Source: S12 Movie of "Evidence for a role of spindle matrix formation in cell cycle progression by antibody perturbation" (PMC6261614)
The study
The authors film living syncytial Drosophila embryos, in which many nuclei divide in a shared cytoplasm, carrying fluorescently tagged proteins. They ask how cell cycle regulators relate to the spindle matrix, a proposed membrane-less assembly around the microtubule spindle, and compare untreated embryos with embryos injected with colchicine or with an antibody against the matrix protein Chromator.

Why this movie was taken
It is the untreated reference for the kinase Polo. The embryo expresses Polo-GFP from a GFP-trap line (green, the only channel; brighter means more Polo). There is no separate marker for DNA, microtubules or the nuclear envelope. Single panel, confocal, 63x objective; whether a single plane or a projection is not stated. The printed clock runs from 00:07:42 to 00:20:35 (12 min 53 s; 346 frames, about 2.2 s apart if evenly spaced). Cycles at these stages normally last about 10 min. No scale bar is visible in the frames seen.

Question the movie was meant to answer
Where is Polo in the embryo, and does its distribution or level change over time as the nuclei go through the cell cycle?

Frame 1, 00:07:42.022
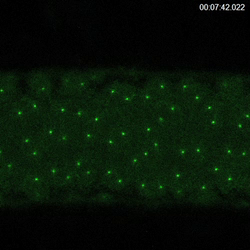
This is a syncytial Drosophila embryo, where nuclei share one cytoplasm beneath the surface and divide almost in step without cytokinesis. Maternal stores of Cdk1-cyclin and Polo drive these short cycles, which alternate S phase and mitosis with essentially no gap phases. From other work, Polo kinase promotes centrosome maturation by helping recruit pericentriolar material, then acts at kinetochores, on the spindle and at the midzone. Fly nuclear envelopes stay partly intact around the spindle, so a protein could also concentrate in the spindle region without simply riding on microtubules. The movie asks when Polo-GFP occupies each of these places in an untreated embryo.

Now Polo sits mainly in compact puncta, almost certainly centrosomes, over a weak, diffuse cytoplasmic pool. Many puncta appear to form pairs, as expected if duplicated centrosomes have separated to opposite sides of a nucleus, though pairing is inferred because neither DNA nor envelope is marked. No kinetochore clusters, spindle-shaped signal or midbody spots are visible, and the nuclei are not obviously brighter than the cytoplasm. The best reading is interphase, probably before mitotic entry; single centrosomes just after a division remain possible, and the coming frames should distinguish these.

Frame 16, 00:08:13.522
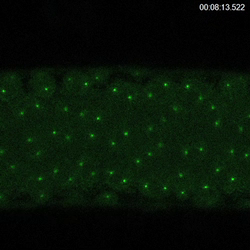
The centrosomes hold their Polo and the embryo remains in the same interphase-like state, with no sign of mitotic entry over these 31 s. Neighbouring puncta that look like pairs stay close to their starting spacing, ranging from unchanged to about a tenth wider (median about 5%), while the whole array drifts slightly together. None splits in two, which favours duplicated centrosomes that have mostly separated and may still be finishing. No Polo has appeared at kinetochores or in a spindle-shaped region.

The weaker centrosomes across the middle of the embryo probably have not lost Polo: they blur abruptly in the last few seconds while others near the curved flanks become sharper, as expected from a small focus shift. At those flanks, Polo's diffuse pool fills rounded domains, several containing a centrosome. These are probably the cytoplasmic islands or surface buds organised around individual nuclei by their centrosomes and the cytoskeleton, so Polo is present throughout the shared cytoplasm as well as concentrated at centrosomes.

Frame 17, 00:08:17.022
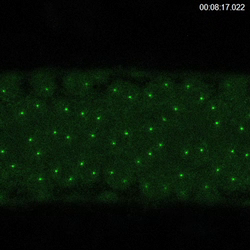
The embryo stays in the same interphase-like state, and its centrosomes have neither gained nor lost Polo in any convincing way. Over just 3.5 s, centrosomes across the middle become sharp and bright again while many along both flanks dim or vanish. On a curved embryo surface, that opposite change fits the focal plane moving back, and it supports the earlier reading that the middle centrosomes had not lost Polo. Real recruitment or release would not be expected to reverse so fast and to follow surface curvature.

The flank buds show how differently the two Polo pools are arranged: one bud keeps its diffuse signal although its centrosome has disappeared from view, so the cytoplasmic pool fills the bud's depth while the centrosomal pool occupies a single small point. The centrosomes keep their spacing and none splits. Polo still marks no kinetochores or spindle, and no nuclear region stands out, so mitotic entry is not yet visible.

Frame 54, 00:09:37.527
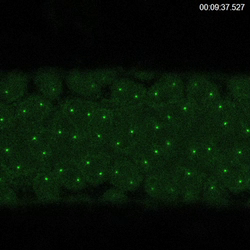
The embryo is still in an interphase-like state, but its centrosome pairs seem to be moving slightly further apart. Over these 80 s, most likely partners gain a few percent to about a fifth in spacing, well beyond the slight stretching of the array as it drifts; a few hardly change. This gradual widening fits duplicated centrosomes completing their separation around each nucleus, probably through motors acting on microtubules and cortical actin. Tilting or reshaping on the curved surface could contribute, since several of the largest gains lie near the flanks.

The flank buds are now rounder and better outlined, and several enclose two centrosomes. This strengthens the inferred pairing: each bud probably houses one nucleus and its two future spindle poles. Bud growth and a small focus change could both sharpen these outlines.

Polo remains in compact centrosomal points with no consistent gain or loss. It marks no kinetochores or spindle region, so mitotic entry is still not visible.

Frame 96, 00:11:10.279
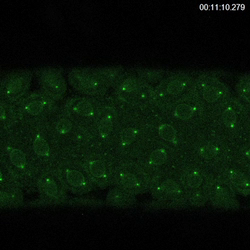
The nuclei are probably entering mitosis: over this interval Polo begins to mark their rims, most likely at or along the nuclear envelope, and starts to rise inside them. No rims are clear until roughly 10:25-10:40; faint outlines then appear around some nuclei and become widespread by 11:10. In other animals, Polo-family kinases bind nuclear pores and help dismantle them at mitotic entry, so a similar recruitment here is plausible. A focal shift into the nuclei could contribute, especially to the uneven appearance, but flank buds cut through earlier showed no such rims.

Almost every clear nucleus sits between two centrosomes, directly confirming the inferred pairing; one has a single centrosome against its rim while the likely partner lies off to one side. Several nuclei taper toward these poles, and some centrosomes now have a broader Polo patch against the rim, perhaps because microtubules pull on the envelope and pericentriolar material expands. Most pairs still widen, by a median of about 6%, although roughly half of that matches stretching of the whole array, so separation has slowed. Polo inside the nuclei, level with the cytoplasm at the start, climbs from about 10:40 to roughly 1.2 times the cytoplasm by 11:10. That points to import beginning together with rim labelling. No distinct kinetochores or spindle are visible yet, which fits prophase.

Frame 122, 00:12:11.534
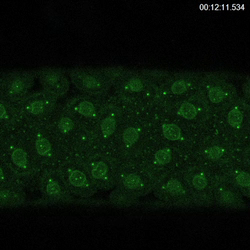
The nuclei are advancing through prophase, and Polo is filling them quickly while the envelope buckles inward beneath the centrosomes. Nuclear Polo climbs steadily to about twice the surrounding cytoplasm in every clear nucleus, which a focus change would hardly produce. The rims persist, so Polo is concentrating before the envelope visibly opens, probably by regulated import. In other fly work, activating phosphorylation exposes Polo's nuclear localisation signal, which it needs to enter embryonic nuclei in prophase, and weakens its binding to Map205, which holds it on interphase microtubules [PMC5700101].

From about 11:45 the Polo rim facing the centrosomes draws inward, forming a clear dent in some nuclei. On average it retreats from close against the centrosome to almost a quarter of the way across the pole-to-pole distance. Growing asters probably push the envelope in, because nuclei stay round in this study's colchicine-treated Polo embryo.

Small Polo foci appear within some nuclei by about 12:00 and in many by 12:11. They are probably centromeres or assembling kinetochores on condensing chromosomes, although neither is marked. They are scattered, with no metaphase alignment or spindle.

Centrosomes keep their Polo with slight dimming, and their pairs widen by about 1-18% (median 8%), more than the array stretches. Cytoplasmic specks also become conspicuous; their identity is unclear.

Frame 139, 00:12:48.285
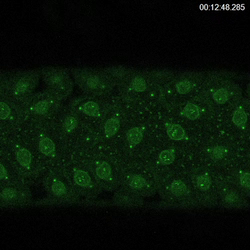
Polo is loading further onto discrete sites inside the nuclei, so the embryo is moving through late prophase. Foci seen earlier in some nuclei are now brighter and more numerous, and some look like short rods or clusters. Their scatter fits centromeres or assembling kinetochores on condensing chromosomes that are not yet aligned. Individual foci come and go within seconds, probably by moving through the optical section, but the overall increase across the embryo persists. In other work, Polo at kinetochores helps stabilise microtubule attachments and supports checkpoint signalling, so it may be loading here before attachment.

The nuclear rims remain, and nuclear Polo gains only a little more, from about 2.0 to 2.2 times the cytoplasm, so no general opening of the envelope is visible. The dents beneath the centrosomes become shallow by about 12:42, leaving smoother and in several cases more lemon-shaped nuclei, but the pole-facing rims still lie about a quarter of the pole-to-pole distance inside each centrosome. Many pairs move apart by a few percent to about a tenth. The envelope has therefore not been drawn out to the poles; the asters may be pushing less locally as the poles part, although tilt could contribute. No spindle-shaped Polo signal is visible yet.

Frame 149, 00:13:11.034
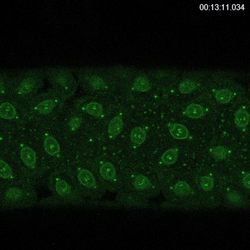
The nuclei are probably passing from late prophase into early prometaphase, with chromosomes starting to gather midway between the poles. In several nuclei Polo's brightest foci and short rods, earlier scattered, now lie in a loose cluster near the centre. If these are kinetochores, early microtubule attachments may be drawing them inward. Others remain off-centre, no tight metaphase row has formed, and foci moving through the optical section could exaggerate the clustering.

The centrosomes continue to separate: most clear pairs widen by about 2-9% in 23 s, and more nuclei become pointed ovals with tips facing the poles. Growing asters and an assembling spindle probably stretch the nuclear boundary.

Polo still marks nearly continuous rims and stays enriched inside them. Drosophila envelopes can open at the poles while membrane persists around the spindle, so these rims do not exclude local opening; Polo alone cannot show when the boundary becomes permeable. No distinct spindle fibres carry Polo yet.

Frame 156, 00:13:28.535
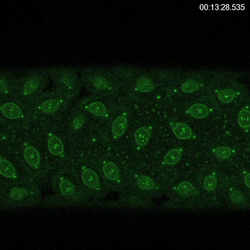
The spindles are probably still assembling in early prometaphase, with the poles moving apart and the chromosomes not yet aligned. Over these 17.5 s most clear centrosome pairs widen by about another 2-8%, although one or two barely change, and the nuclei stay pulled to points facing their poles. The continuing trend fits microtubules pushing the poles apart and stretching the nuclear boundary.

Inside the nuclei, Polo's foci remain loosely clustered around the centre. In several nuclei they appear as two or more short, side-by-side rods lying roughly along the pole-to-pole axis. If these are kinetochores, the rods could be unresolved sister pairs beginning to attach to opposite poles, but the optical section is too coarse to show this. No compact metaphase row has formed.

Polo still outlines the nuclei and remains enriched within them, with no convincing change in amount. Any loss of the permeability barrier has therefore not dispersed this pool, and no fibre-like spindle signal is visible.

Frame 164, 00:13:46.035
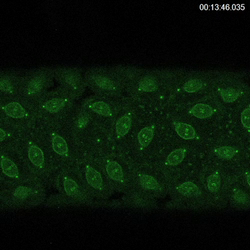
The spindles are still elongating, and chromosomes are probably congressing in prometaphase. Most clear centrosome pairs widen by about another 1-7% in 17.5 s, with one or two almost unchanged, while the nuclear boundaries narrow toward the poles. Continued pole separation fits microtubules pushing from within, with cortical and astral pulling as possible contributors.

Polo's foci mostly stay near the middle of each nucleus. In one nucleus two parallel rods, aligned with the pole-to-pole axis, persist throughout, so they are more than a passing flicker. In another, a faint row develops across that axis in the last several seconds, perhaps the first hint of a metaphase plate. Neighbours still have loose or off-centre foci, so alignment is uneven or only partly captured by the optical section.

Polo still outlines the nuclei and fills them above the cytoplasm, so the surrounding region keeps its Polo while the poles move. No fibres are evident. Many cytoplasmic specks look fainter, though focus could explain that.

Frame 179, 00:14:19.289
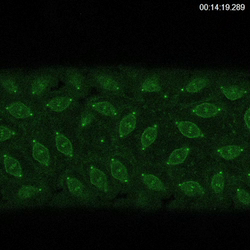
The spindles are probably in mid-to-late prometaphase, still lengthening while most chromosomes settle near the midpoint between the poles. Clear centrosome pairs widen by about 2-9% over these 33 s, a similar range to each of the previous 17.5 s steps, so elongation is probably slowing as microtubule forces approach balance. The Polo-filled regions now taper almost to their centrosomes, taking on a more spindle-like outline.

Polo's foci and short rods mostly stay in a small central group. Side-by-side rods persist in some nuclei, as expected if kinetochores are attaching to opposite poles, but rows across the axis remain short and uneven, so full metaphase alignment is not established.

Polo's rims persist with no consistent loss, while its interior pool eases from about 2.3 to 2.0 times the cytoplasm. A modest release or spread of the pool is plausible, though focus could contribute. Most of it is therefore retained as the spindle forms, without obvious fibres. The cytoplasmic specks have faded further, by release of Polo, movement or focus.

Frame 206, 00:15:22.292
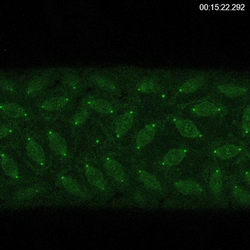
The spindles are probably settling into metaphase: they have nearly stopped lengthening while Polo fades from the sites most likely to be kinetochores. Over these 63 s, clear centrosome pairs change from about -2% to +9%, most gaining 3-7%, so pole separation is now much slower, as expected when outward and inward microtubule forces balance.

Polo's central foci dim from about 14:42, unevenly, and by 15:22 remain clear in only a few spindles. In other work, kinetochore Polo declines as attachments mature, which fits here, but kinetochores leaving the optical section could contribute. No sharp plate forms, and no foci split toward the poles, so anaphase is not visible.

Polo's rims fade too, leaving tapered regions that are dimmer but still above the cytoplasm. Envelope remodelling with partial release of Polo is plausible, though focus or bleaching could add to it. That the pool stays spindle-shaped suggests binding or confinement there. Centrosomes keep compact, distinct Polo.

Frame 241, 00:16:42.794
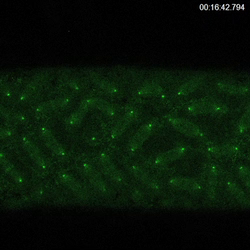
The spindles have entered anaphase, and Polo shows the likely path of the chromatids. From about 15:25 the remaining Polo signal fades first at the spindle equator, then at positions nearer the poles, while it gains just inside both centrosomes; from about 15:50 small patches are clear there in several spindles. Averaged over the clear spindles, this is one central signal dividing and moving to opposite poles. It is probably kinetochore-bound Polo carried with separating chromatids, although chromosomes are unmarked and single sister foci cannot be followed.

The poles at first barely part, by about 3% in the opening half minute, and then separate quickly, giving total gains of about 21-23% toward one end of the imaged stretch and 9-17% elsewhere. Poleward chromatid movement therefore probably precedes spindle elongation, which is expected when midzone motors slide overlapping microtubules and cortical forces pull the poles. The gradient fits a mitotic wave, common in these embryos, with one end slightly ahead.

By 16:42 many spindle regions have narrowed from pointed ovals to nearly parallel-sided bands, and their Polo has fallen from about 1.8 to 1.5 times the cytoplasm. Release into the cytoplasm or degradation could cause this loss, with focus contributing. Because centrosomes keep bright Polo, simple bleaching is less likely. No distinct midzone band or midbody spot is visible yet.

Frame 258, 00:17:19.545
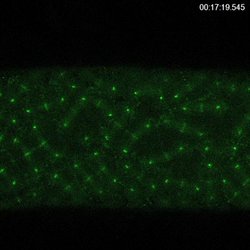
The spindles are in late anaphase, probably entering telophase, and Polo is moving onto their midzones. This confirms the earlier inference of anaphase. Faint patches appear midway between the poles in a few spindles from about 16:45, clearest toward the end already judged ahead. They then sharpen into short bars across the spindle axis, and by 17:19 many spindles carry one, though a few still show only a plain band. In other work, PRC1-family and kinesin-6 proteins recruit Polo-family kinases to antiparallel microtubules once Cdk1 activity falls. Similar docking here would help organise the midzone even though no cytokinesis follows.

Clear pole pairs widen by about another 4-18% (median 13%) in 37 s, so elongation remains fast, as expected with midzone sliding or cortical pulling. Meanwhile the Polo-filled spindle regions thin or merge into the cytoplasm, suggesting the broad pool is dispersing as a smaller fraction concentrates centrally. Centrosomal Polo remains bright. A thin Polo line now joins two neighbouring midzones; its nature is unclear.

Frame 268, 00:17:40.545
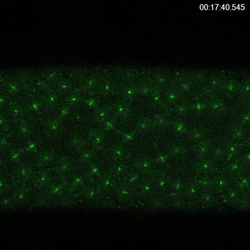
Polo is concentrating on the spindle midzones, so most spindles are now in late anaphase or telophase. Across the embryo the faint bars sharpen into compact bright bars, still crossing the spindle axis, and many now rival or outshine the centrosomes. Antiparallel microtubules are probably being bundled into a tighter overlap that holds more docked Polo.

The bars begin gaining before about 17:35, when many central centrosomes dim abruptly. A small focus shift from poles toward midzones could therefore explain that dimming and exaggerate the later gain. Flank centrosomes mostly stay bright, so general loss of centrosomal Polo is not established. A few centrosomes look elongated or doubled, possibly starting to split. Clear poles part by up to about 8% (median 3%), no more than the drifting array itself stretches, so further spindle elongation cannot be shown.

The line joining two midzones persists, and a second pair is now linked. In other fly work, PRC1-family proteins mark overlaps between neighbouring asters, so Polo may be docking there too. The spindle regions fade further, and no daughter nuclei are outlined.

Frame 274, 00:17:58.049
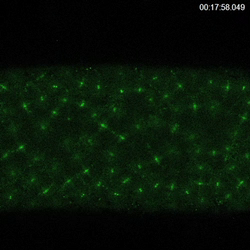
The embryo is in telophase, with Polo holding on the spindle midzones while several centrosomes begin to resolve into two. Elongated centrosomes near both flanks become close doublets, clearest in one that is now two separate dots. That supports the earlier guess of splitting; in other work on these embryos, centrosomes separate around telophase, ready for the next cycle.

The midzone bars mostly remain compact and bright without further general gain. The two links between neighbouring midzones persist, and a thin Polo line now also runs along a chain near one flank. Overlapping microtubules from adjacent spindles or asters probably carry this Polo, though microtubules are unmarked.

Central centrosomes keep dimming and blurring, and a few central midzones blur too, which points to focus, with some real release possible. The array slides along the embryo, faster at one end, stretching by about 3-4%, so small changes in pole spacing cannot be read as spindle elongation. No daughter nuclei are outlined.

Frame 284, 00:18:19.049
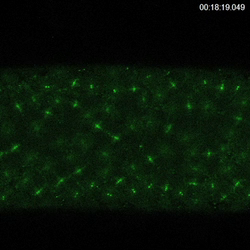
The embryo remains in telophase, and more of its centrosomes have resolved into two. Several near both flanks that were elongated or barely double are now distinct pairs of Polo dots. The pair already resolved stays close together, so the new centrosomes have separated only slightly from each other. This strengthens the splitting interpretation: each daughter nucleus is probably acquiring the two centrosomes that will form its next spindle poles.

Polo stays on the midzone bars without a clear overall gain or loss. The links between neighbouring midzones also persist, and the spacing of the clearest linked pair hardly changes, suggesting stable microtubule overlaps rather than an active pull together.

Central centrosomes spread into dim, broad patches while flank centrosomes stay compact, which still favours focus on a curved surface. In other work, pericentriolar material disperses as mitosis ends, so some real Polo release is possible. No daughter nuclei are outlined, so nuclear reformation cannot be judged from Polo yet.

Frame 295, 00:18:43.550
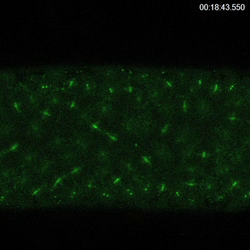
The embryo is still in telophase. Its new centrosomes are separating a little further, while Polo on the midzones is drawn into slightly longer, thinner shapes. Several Polo doublets along the flanks are now clearer or a little wider, and a few more centrosomes resolve into two. The array as a whole shortens by 1-2% as it slides, so general stretching cannot explain this. Microtubule motors are probably beginning to push the paired centrosomes apart.

Several midzone bars lengthen, including one in a linked pair that now extends toward its neighbour, and the links persist. The microtubule overlaps holding Polo may be remodelling or tilting, but there is no general loss from the midzones, so spindle disassembly is not complete.

Central centrosomes fade further into broad haze while flank centrosomes stay compact, so focus and dispersal of pericentriolar material remain hard to separate. Broad, faint patches near the middle have no definite rims and cannot be called daughter nuclei.

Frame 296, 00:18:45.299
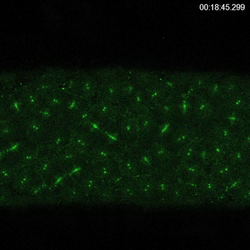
The embryo is still in telophase, and its central centrosomes turn out to have kept compact Polo and to have already resolved into pairs. Within 1.75 s, central hazes give way to sharp dots, many of them close doublets, while many centrosomes and midzones near the flanks dim. That opposite change is far too fast for coordinated recruitment and release and fits a focal shift. Much of the central dimming I described since 17:40 was therefore focus, and wholesale loss of centrosomal Polo is ruled out, although a partial decline remains possible.

Some midzone bars now clearly lie between two doublets, one near each old spindle pole. Each daughter nucleus is thus probably inheriting two centrosomes before the spindle remnant is gone, as expected in cycles with almost no gap phases. The two dots sit only about a tenth to a sixth of the old pole-to-pole distance apart, so separation is at an early stage. Polo persists on the central midzones and their links, and no daughter nucleus has a clear rim.

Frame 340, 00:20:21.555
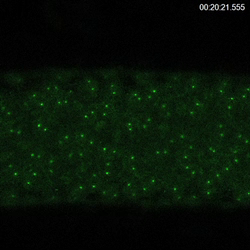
The embryo is leaving telophase and entering the next interphase: Polo disperses from the spindle midzones while it stays on the separating centrosomes. The links between midzones fade by about 19:34. The bars shorten and soften into rounded hazes by 19:50, and by 20:21 only traces remain. Nearby centrosomes stay sharp, so bleaching or a general focus shift cannot explain this, although the midzones could partly sink below the optical section. The overlap microtubules are probably disassembling and releasing Polo into the cytoplasm.

Meanwhile, clear centrosome pairs widen steadily to about 2-3 times their earlier spacing while the array itself shortens slightly. Motors acting on microtubules and cortical actin are probably moving each pair around its daughter nucleus, setting up the next spindle poles. Rounded cytoplasmic domains, probably interphase buds, reappear along the flanks. With no clear nuclear rims, kinetochores or spindle-shaped pool, Polo has returned to the centrosome-plus-cytoplasm pattern seen at the start.

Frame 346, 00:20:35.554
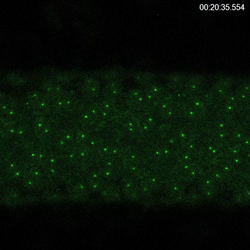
The embryo is in early interphase, and its duplicated centrosomes are still separating around the daughter nuclei to form the next spindle poles. In 14 s the most closely spaced pairs widen by about 13-17%, whereas most of the others gain only 1-11%. The array shows no stretch. That is roughly half the average rate of the preceding minute and a half, so separation is probably slowing as partners approach opposite sides of a nucleus, although tilt adds some scatter.

Polo remains in compact centrosomal points over a weak cytoplasmic pool. Between about 20:30 and 20:34, many central centrosomes sharpen while several at the flanks fade, which fits another small focal shift. The last midzone hazes become hard to see in the same seconds, so their final disappearance cannot be credited to release alone.

With no nuclear rims, kinetochore foci or spindle-shaped pool, Polo has completed its circuit: centrosomes throughout, then nuclear rims, nuclear interior, probable kinetochores and midzones in turn. This movie shows redistribution clearly; whether total Polo changes remains unresolved.

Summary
In this syncytial embryo, nuclei divide nearly in step in shared cytoplasm while Polo moves between the structures that build and separate the spindles. From 07:42 to about 10:25, Polo marks centrosomes over a weak cytoplasmic pool. From about 10:40 it marks nuclear rims and starts to enter the nuclei, probably by import, reaching about twice the cytoplasm by 12:11. The rims dent inward beneath the centrosomes from about 11:45 and smooth again by about 12:48. Foci that are probably kinetochores appear by about 12:00. Between 13:11 and 14:19 the poles separate, the foci gather centrally and the Polo-filled regions become spindle-shaped. The foci fade from about 14:42, and from about 15:25 the remaining signal divides toward both poles, the probable start of anaphase. The poles then separate quickly, the spindle-region pool falls to about 1.5 times the cytoplasm by 16:42, and Polo collects on midzones from about 16:45, probably by docking on overlapping microtubules. Centrosomes resolve into pairs from about 17:58, before the midzones fade by 20:21. At 20:35 the embryo is back in interphase, with more densely packed centrosomes still separating around presumed daughter nuclei. Chromosomes, envelopes and microtubules are inferred throughout.

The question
The movie answers the distribution question clearly: Polo stays at centrosomes and changes its other sites with the cycle. Centrosomes plus cytoplasm are seen at 07:42 and 20:35, rims, nuclear interior and probable kinetochores at 12:11, a spindle-shaped region at 14:19, and midzones at 17:58. Local levels clearly rise and fall. Mean signal in the section changes much less, rising about 14% by mid-mitosis and then falling slightly below its start, but focal shifts, possible bleaching and the thin section prevent a reliable total. The spindle-shaped pool without obvious fibres is compatible with a spindle matrix, but also with confinement by remaining envelope or unresolved microtubule binding. In this study's colchicine-treated Polo embryo, nuclei still fill with Polo, and irregular Polo-rich patches remain after the rims fade, so gathering there may not need a spindle; chromatin binding could also hold it. Without more markers, these explanations cannot be separated.

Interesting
1. Thin Polo lines join some neighbouring midzones (17:19-18:45, clear at 17:58) and fade by about 19:34. They may be microtubule overlaps between adjacent spindles or asters. The links are well seen, but their identity is uncertain. Co-imaging microtubules and the PRC1-family protein Feo, then depleting Feo, would test this.

2. Cytoplasmic Polo specks multiply from about 11:10, peak near 12:48 and fall to roughly a third of that by 14:42. They could be Polo-bearing membranes, condensates or annulate lamellae, the pore-containing cytoplasmic membranes of these embryos [PMC4967450]. Similar specks appear in prophase in the colchicine-treated embryo, so they may not need microtubules. I am fairly sure of the change and unsure of its cause, since focus contributes. Z-stacks with membrane and pore markers, plus photobleaching recovery, would help.

3. One centrosome seems to lose its nucleus. At 07:42 it lies at an ordinary pair distance from a partner, but the nucleus that appears by 11:10 sits against the partner alone, and the loose centrosome stays spindle-free. By about 16:11 that nucleus's spindle seems to converge on a neighbour's pole. It may have detached, or the true second pole may lie out of section. My confidence is moderate that it is free and low on the cause. Deep z-stacks with histone and centrosome markers, followed from the previous cycle, would distinguish these.

